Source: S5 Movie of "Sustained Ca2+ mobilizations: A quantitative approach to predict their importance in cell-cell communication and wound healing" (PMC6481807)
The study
The authors scratch-wound sheets of human corneal limbal epithelial (HCLE) cells, film calcium signals, cell shape and cell movement, and test what purinergic receptors and pannexin channels do in the response.

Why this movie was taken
It is the treated half of a pair; the other movie uses a scrambled control peptide. Confluent HCLE cells were given 100 µM 10Panx, a peptide inhibitor of pannexin channels, for an hour, then scratch-wounded. Single grayscale panel, Zeiss 880 confocal, 20x, one image every 5 min for about 16 h (200 frames), starting immediately after injury according to the methods. Scale bar 66 µm. The marker is not fully certain: the caption mentions the calcium dye Fluo3-AM, but the main text and matching figure say these migration movies show SiR-Actin, a live F-actin probe, in grayscale. No label in the frames confirms the treatment.

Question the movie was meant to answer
With pannexin channels inhibited, how do cells at the wound edge and further back move, and what happens to the wound area over time?

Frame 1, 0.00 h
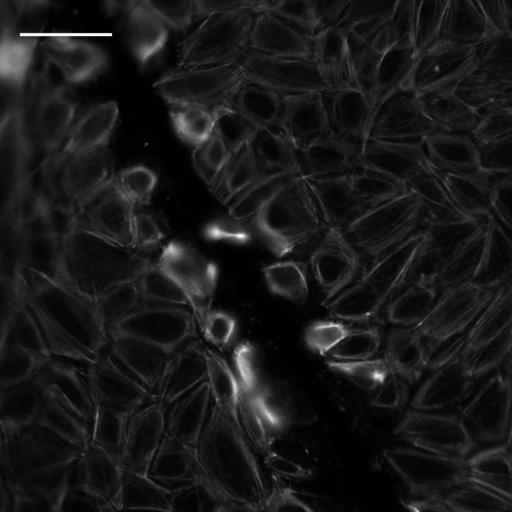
This is a sheet of human corneal limbal epithelial cells, held together by junctions and just cut by a scratch. The signal outlines cell cortices and parallel stress fibres and leaves cell interiors dark. That fits SiR-Actin binding F-actin far better than Fluo3, which would fill the cytoplasm, so I read brightness as F-actin.

In corneal epithelia generally, injured cells spill ATP, which drives calcium signals in neighbours through purinergic receptors. Pannexin channels can release more ATP and extend that signal. Edge cells then build lamellipodia by actin polymerization and crawl into the gap, while followers are pulled along through their junctions. Here 10Panx should block the pannexin step, so the movie tests how well edge and follower cells move without it.

At this moment the sheet is wounded but has not visibly begun to migrate. A cell-free gap, roughly 30–60 µm wide, separates two margins without broad lamellipodia. Behind them, cells remain packed and polygonal, with stress fibres running in varied directions. Several margin cells are rounded with intense cortical actin, probably because they lost neighbours and adhesion and contracted; their extra height may add to the brightness. The bright, dumbbell-shaped body within the gap is probably a torn or detached cell remnant.

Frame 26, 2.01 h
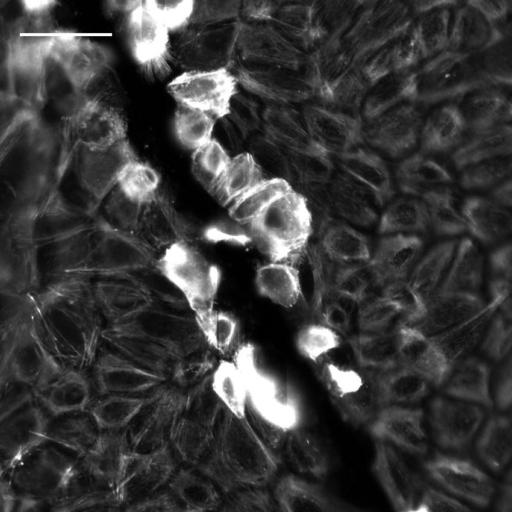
The living sheet separates from its damaged margin cells, then starts moving toward the wound. Within the first 20 minutes, a row of margin cells became intensely F-actin-probe positive and drew in their edges, leaving dark spaces behind them. Cells further back stayed within about 1–2 µm over that time, so the sheet did not visibly recoil; contraction and lost junctions in the margin cells probably opened the spaces. The bright cells then hardly changed shape or position, and neither did the dumbbell remnant. I now think many are dying or badly injured rather than merely contracted, perhaps brighter because damaged membranes and lost efflux let in more SiR-Actin.

The dim cells behind are the active ones. They creep wound-ward within the first hour and speed up in the second, when lower-right cells travel about 14–16 µm and lower-left cells 8–12 µm; rows just behind the bright upper margin barely move. In the lower wound, dim cells pass the bright bodies, and overall gap area has fallen by roughly 40–50%. Further back, long stress fibres became less prominent and cells looked rounder, though a focus shift could contribute. Migration has therefore started despite the reported 10Panx; its speed needs the control.

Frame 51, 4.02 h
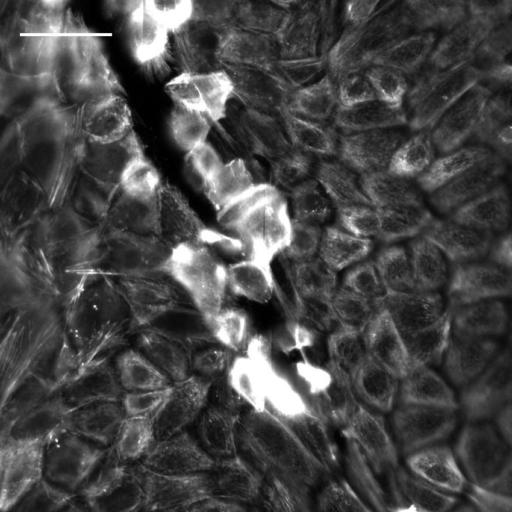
Both margins are now advancing, and the lower wound has nearly closed: opposing dim cells meet or leave only a thin slit by 4 h, most of this gained by about 3.4 h. Their elongated, low-F-actin edges suggest flattened crawling cells, though individual lamellipodia are not resolved.

Both sheets move together toward each other. Follower cells several rows back shift about 18–25 µm on the right and 17–26 µm on the lower left while staying packed, probably combining junctional pulling with their own crawling. Many show fewer stress fibres than at the start, consistent with remodelling for movement.

The intensely labelled bodies are no longer stationary, as they were earlier. Several shift roughly 20 µm into the gap, probably pushed or dragged by the sheet. One shrinks into a star-shaped remnant tethered to its neighbour, supporting damage or death.

The upper wound narrows less: its topmost labelled cells barely move, and cells beside it shift only about 7–9 µm, so the bright cells may obstruct the living edge. Closure clearly proceeds despite the reported 10Panx, but slowing cannot be judged without the control.

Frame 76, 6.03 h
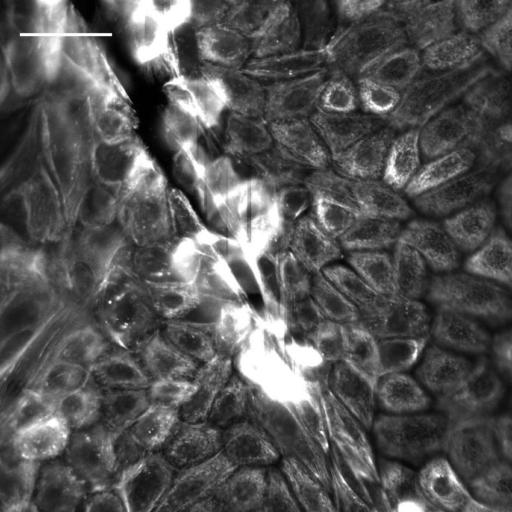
The two margins are now closing the remaining wound while building contractile-looking actin along it. From about 4.3 h, thin F-actin strands run down from the large intensely labelled cell toward the star-shaped remnant. They thicken until, by 6 h, bundles flank a shrinking pocket and continue up the right margin. Such cables can cinch epithelial wounds through myosin II; here they could instead be stress fibres in stretched edge cells. This assembly makes my earlier reading of many bright cells as dying too broad: some, or living cells beneath them, are remodelling actin.

The slit in the lower wound has sealed, leaving elongated cells with fibres parallel to the seam. The upper gap remains open, narrowing by only about 5–10 µm in places. Followers on both sides stay packed and keep coming: right-hand rows shift about 9–15 µm wound-ward and left-hand rows about 9–17 µm. Most move less than in the previous two hours, perhaps because opposing sheets now meet and resist further advance.

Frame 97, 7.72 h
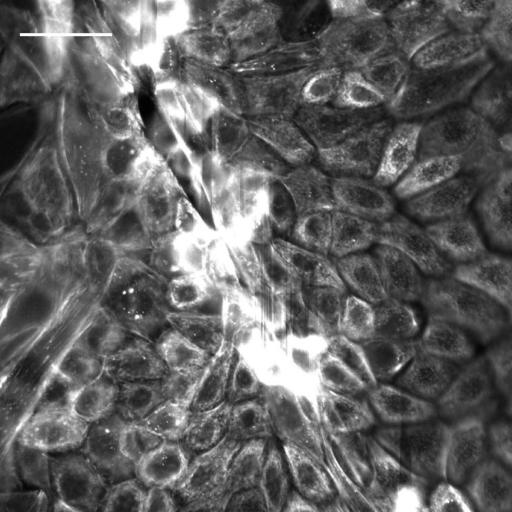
The two margins are zipping the remaining wound shut from both ends. The pocket flanked by F-actin bundles is gone by about 6.9 h: its bundles drew together and merged into one dense seam, which supports cable-like contraction, although crawling cells beneath could also have closed it. By about 7.2 h, the topmost labelled cell and the opposite margin came together, pinching off the wound's upper end. A slit roughly 125 µm long is still recognizable, but only a piece about 20 µm long and 8 µm wide is as dark as empty substrate, where the gap was about 22 µm wide at 6 h. The rest is dim rather than black, perhaps because thin cell edges already cover it or bright neighbours add haze.

The left sheet keeps advancing and now outpaces most of the right: left-hand rows shift about 9–15 µm, right-hand rows about 5–10 µm. Behind the left margin, cells build thicker, longer stress fibres, probably because they are being stretched and pulled. Below the intensely labelled clump, cells lengthen toward it, suggesting tension focused there.

The upper wound was therefore delayed rather than blocked, despite the reported 10Panx.

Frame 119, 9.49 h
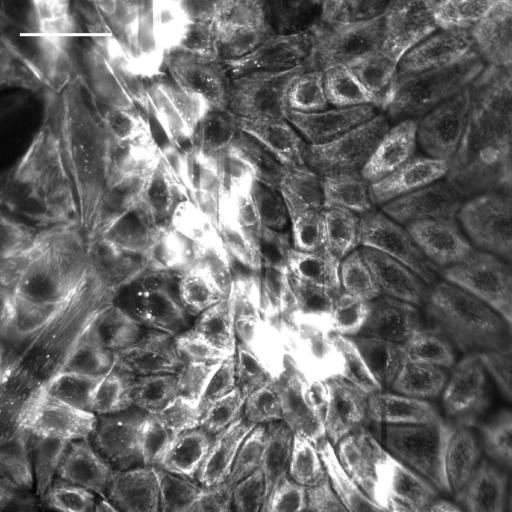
The two margins finish zipping the upper wound shut. The last patch as dark as empty substrate is lost between about 8.2 and 8.6 h; the dim slit around it then narrows until, by 9.49 h, only a grey pocket roughly 20 µm long is clear. That pocket may be thinly covered by cell, though haze from bright neighbours could hide a small opening. Taut F-actin bundles lie side by side along the former slit, so edge cells have come together there, though the images cannot show whether new junctions have formed.

Movement continues as the gap disappears, and it is lopsided. Left-hand cells beside and behind the lower seam shift about 9–15 µm wound-ward, while right-hand rows move only about 3–6 µm. Next to the seam, several right-hand cells become smaller and rounder with stronger cortical F-actin, probably because cells keep arriving from the left where there is little free space. Dark streaks beside the brightest bodies look like a scanning artefact, not new gaps.

Inhibited or not, the sheet has closed this narrow wound or nearly so by 9.5 h; only the control can show whether 10Panx slowed it.

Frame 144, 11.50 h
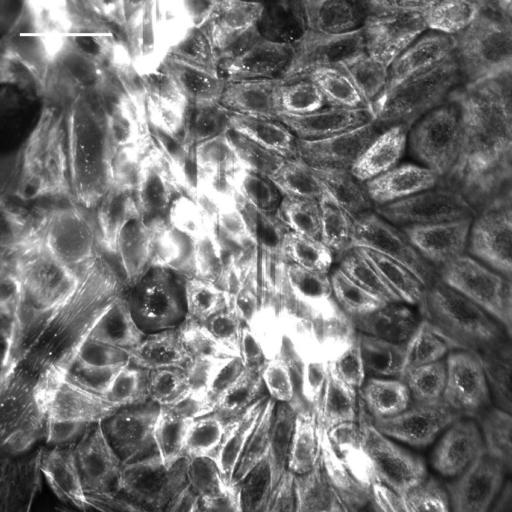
Wound closure has given way to rearrangement around the seam. The last upper pocket is no longer distinguishable by 11.5 h, and the long F-actin bundles along it have become less continuous, as expected if a closing cable is dismantled, though overlying bright cells obscure part of it.

The cells nevertheless keep moving. Lower-left cells travel about 10–16 µm toward the intensely labelled clump and distant upper-right rows about 9 µm wound-ward, but right-hand cells beside the middle and lower seam no longer advance. Below the clump, cells stretch into a fan converging beneath one small cell, which gains a sharper F-actin cortex and rises about 15 µm from around 10.1 h. This supports tension focused at the clump; crowding could add to it.

Far behind the left margin, at the lower corner of the field, the sheet starts to part: from about 10.8 h a near-black area appears beside a cell with an F-actin-rich free edge. The cells pulled toward the seam have probably torn away from those behind, though the field edge hides the full opening.

Left of the seam, a weakly labelled, irregular cell compacts into a rounded body after about 10.8 h. It may be extruding or dying, but a single focal plane cannot establish this.

So motion outlasts visible closure despite the reported 10Panx.

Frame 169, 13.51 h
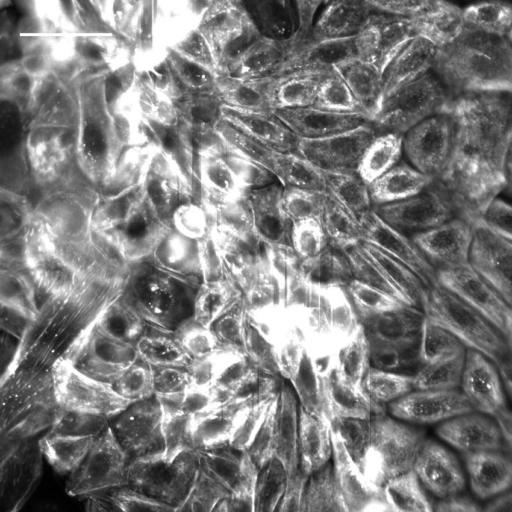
The sealed sheet is now rearranging as a flow of cells across the seam, not as two margins pressing inward. Lower-left cells travel another 8–10 µm toward and past the old wound line, while lower-right cells, including the small intensely labelled body, shift a similar distance away from it. Distant upper-right followers still move about 5 µm wound-ward, so stage drift cannot explain this. Crowding at the lower seam is probably relaxing sideways through junctions.

Behind that flow, the opening at the lower-left corner of the field grows about threefold, to roughly 1,300 µm², and becomes as dark as the original wound. F-actin-rich cells line its edge, so the sheet has probably pulled apart there as cells left for the seam.

The small cell beneath the clump is drawn up another 15 µm or so and half disappears into it, and the fan's apex follows, supporting sustained pull toward the clump. Along the upper seam, the intense signal gives way to recognizable cells with dark nuclei, and one bright body rounds up with a sharp F-actin rim.

The compacted cell left of the seam spreads into an irregular outline after about 12.9 h, which weakens my suggestion that it was dying or being extruded. No gap reopens along the seam itself despite the reported 10Panx.

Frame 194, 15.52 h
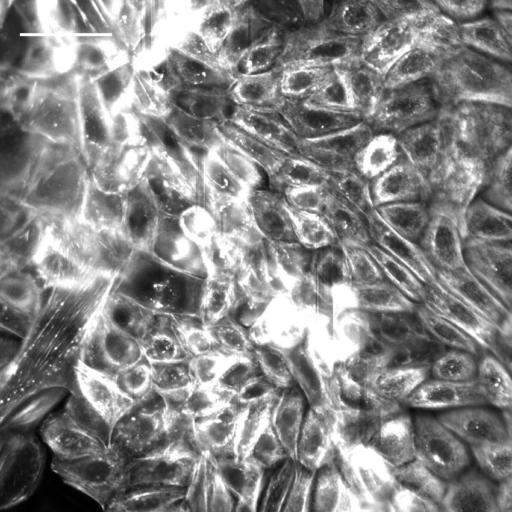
The closed sheet is now relaxing and exchanging neighbours around the seam. The fan beneath the intensely labelled clump is coming undone: its apex drops about 10–15 µm away from the clump, mainly after 14.4 h, while a dark spindle-shaped cell stays clear and a neighbour widens between clump and fan. The formerly stretched fan cells become broader, so the pull toward the clump that I called sustained has probably weakened; crowding from inserting cells could also push the apex away. The clump itself splits into two lobes.

Lower-right cells still drift roughly 6–12 µm away from the seam, but many lower-left cells now move only a few micrometres and upper-right followers show no clear inward movement, so the coordinated flow is fading. As the left-hand flow stops, the opening at the lower-left corner stops growing: it peaks near 1,900 µm² around 14.8 h and is slightly smaller by 15.5 h as bordering cells flatten along it. Left of the seam, the large weakly labelled cell lengthens and straightens its edges, suggesting stretch.

No gap reopens at the wound itself by 15.5 h, so closure holds there despite the reported 10Panx. Any slowing still needs the control.

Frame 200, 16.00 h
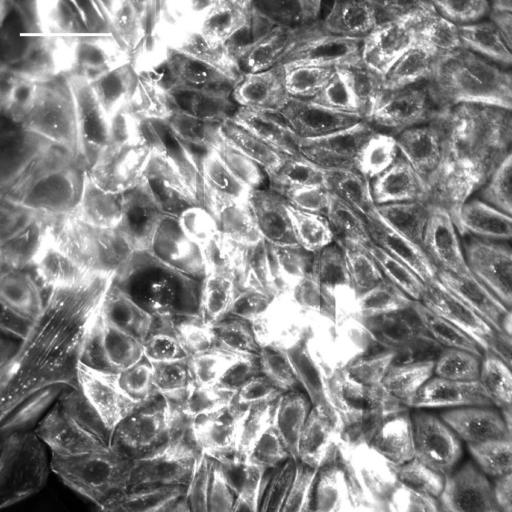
The healed sheet is still making local adjustments, with no renewed drive across the old wound. Most cells move only about 1–3 µm in this half hour; lower-right cells still slip slightly away from the seam, while the dark spindle-shaped cell and the unwound fan barely move, so relaxation there has nearly settled. Just right of the intensely labelled clump, one flat cell narrows and tilts into a leaf shape. Cells below it gain pointed, F-actin-rich edges toward the clump, probably protrusions or tethered junctions as neighbours shift. Left of the clump, a cell with a dark nucleus becomes clear where there was a dark pocket, perhaps spreading in or coming into focus.

The large weakly labelled cell left of the seam keeps its straight borders, so any stretch persists; only its dark centre looks rounder, which a focus change could produce. The opening at the lower-left corner shrinks a little more, to about 1,500 µm², as its bordering cells probably begin to re-cover it.

The seam stays closed at 16 h. Reported 10Panx therefore did not prevent collective migration or closure of this narrow wound; whether it altered their rate or coordination needs the scrambled-peptide control.

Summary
A cut corneal epithelial sheet closes by crawling, junctional pulling and probably contraction of its edge cells. The signal behaves like SiR-Actin, marking cortices and stress fibres. At 0 h a gap averaging about 40 µm separated the margins. Within 20 minutes a row of margin cells became intensely labelled and drew away from a sheet that itself stayed put. The sheet crept wound-ward within the first hour and sped up in the second. Cells behind and beneath the bright row did much of the work: followers on both sides shifted about 17–26 µm between 2 and 4 h (less beside the upper wound), stayed packed and lost prominent stress fibres. The lower wound nearly closed by 4 h and sealed by 6 h. The upper wound lagged, perhaps obstructed by damaged cells. F-actin bundles formed along the remaining wound from about 4.3 h, and the margins zipped together; the last substrate-dark patch vanished by about 8.6 h and the last grey pocket by 11.5 h. From about 6 h the left sheet did most of the moving. Motion then became flow and neighbour exchange across the seam, fading by 16 h, while a second opening appeared far behind the left margin.

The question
With reported 10Panx, edge and follower cells moved collectively toward the wound from both sides. Lower-right cells were fastest at about 1–2.5 h (11–19 µm/h); most other followers were fastest around 2–4 h (about 9–14 µm/h). Wound area fell by roughly 40–50% by 2 h and over 80% by 4 h (0.00 versus 4.02 h), then slowly in the upper wound. The scrambled-peptide movie closed sooner, by about 5.5 h against 8.2–8.6 h here, but its gap began narrower (about 27 µm on average). Its area fell by only about 30–40% by 2 h, and its followers moved at broadly similar speeds. This pair therefore shows later final closure with 10Panx, confined to the upper wound, but no early slowing. In another HCLE study, 10Panx cut closure at 2 h to about 13%, against 67% without inhibitor [PMC9117764]; this field does not show so strong a block. One field per condition cannot separate treatment from wound width and obstructing cells. Intensely labelled margin cells also collect in the control, so they are not specific to 10Panx. Nothing in the frames confirms that the channels were blocked.

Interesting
1. Right of the seam, narrow cells align in a diagonal band by 13.51–16.00 h. The band may mark shear between upper-right cells moving wound-ward and lower-right cells moving away. Stretched cells have been reported in 10Panx-treated corneal cultures [PMC8295002], but elongated cells also occur in the control here. The alignment is clear; shear is a moderate-confidence guess. Velocity mapping and laser cuts across and along the band would test it.

2. At the lower-left corner, far from the seam, a dark area opens from about 10.8 h, reaches roughly 1,900 µm² near 14.8 h and shrinks slightly by 16.00 h. It becomes as dark as the original wound and is lined by F-actin-rich cells, so cells pulled toward the seam probably tore the sheet behind them. The control shows only a small dark patch late at its edge. Confidence is moderate, because the field cuts it off; a membrane dye, z-stacks and a wider field would decide. If real, it would suggest poorer follower cohesion, which more fields could test.

3. Perinuclear labelling and puncta rise sheet-wide as early stress fibres fade, yet one large left-hand cell keeps thick parallel fibres. Overall signal rises about fivefold here and twofold in the control, so 10Panx need not be the cause. It could reflect probe uptake, endosomal trapping or actin remodelling, since natural-product actin probes can alter filament dynamics [PMC12684325]. The change is clear, its cause uncertain. Unwounded labelled sheets, LifeAct and fixed phalloidin time points would separate these.

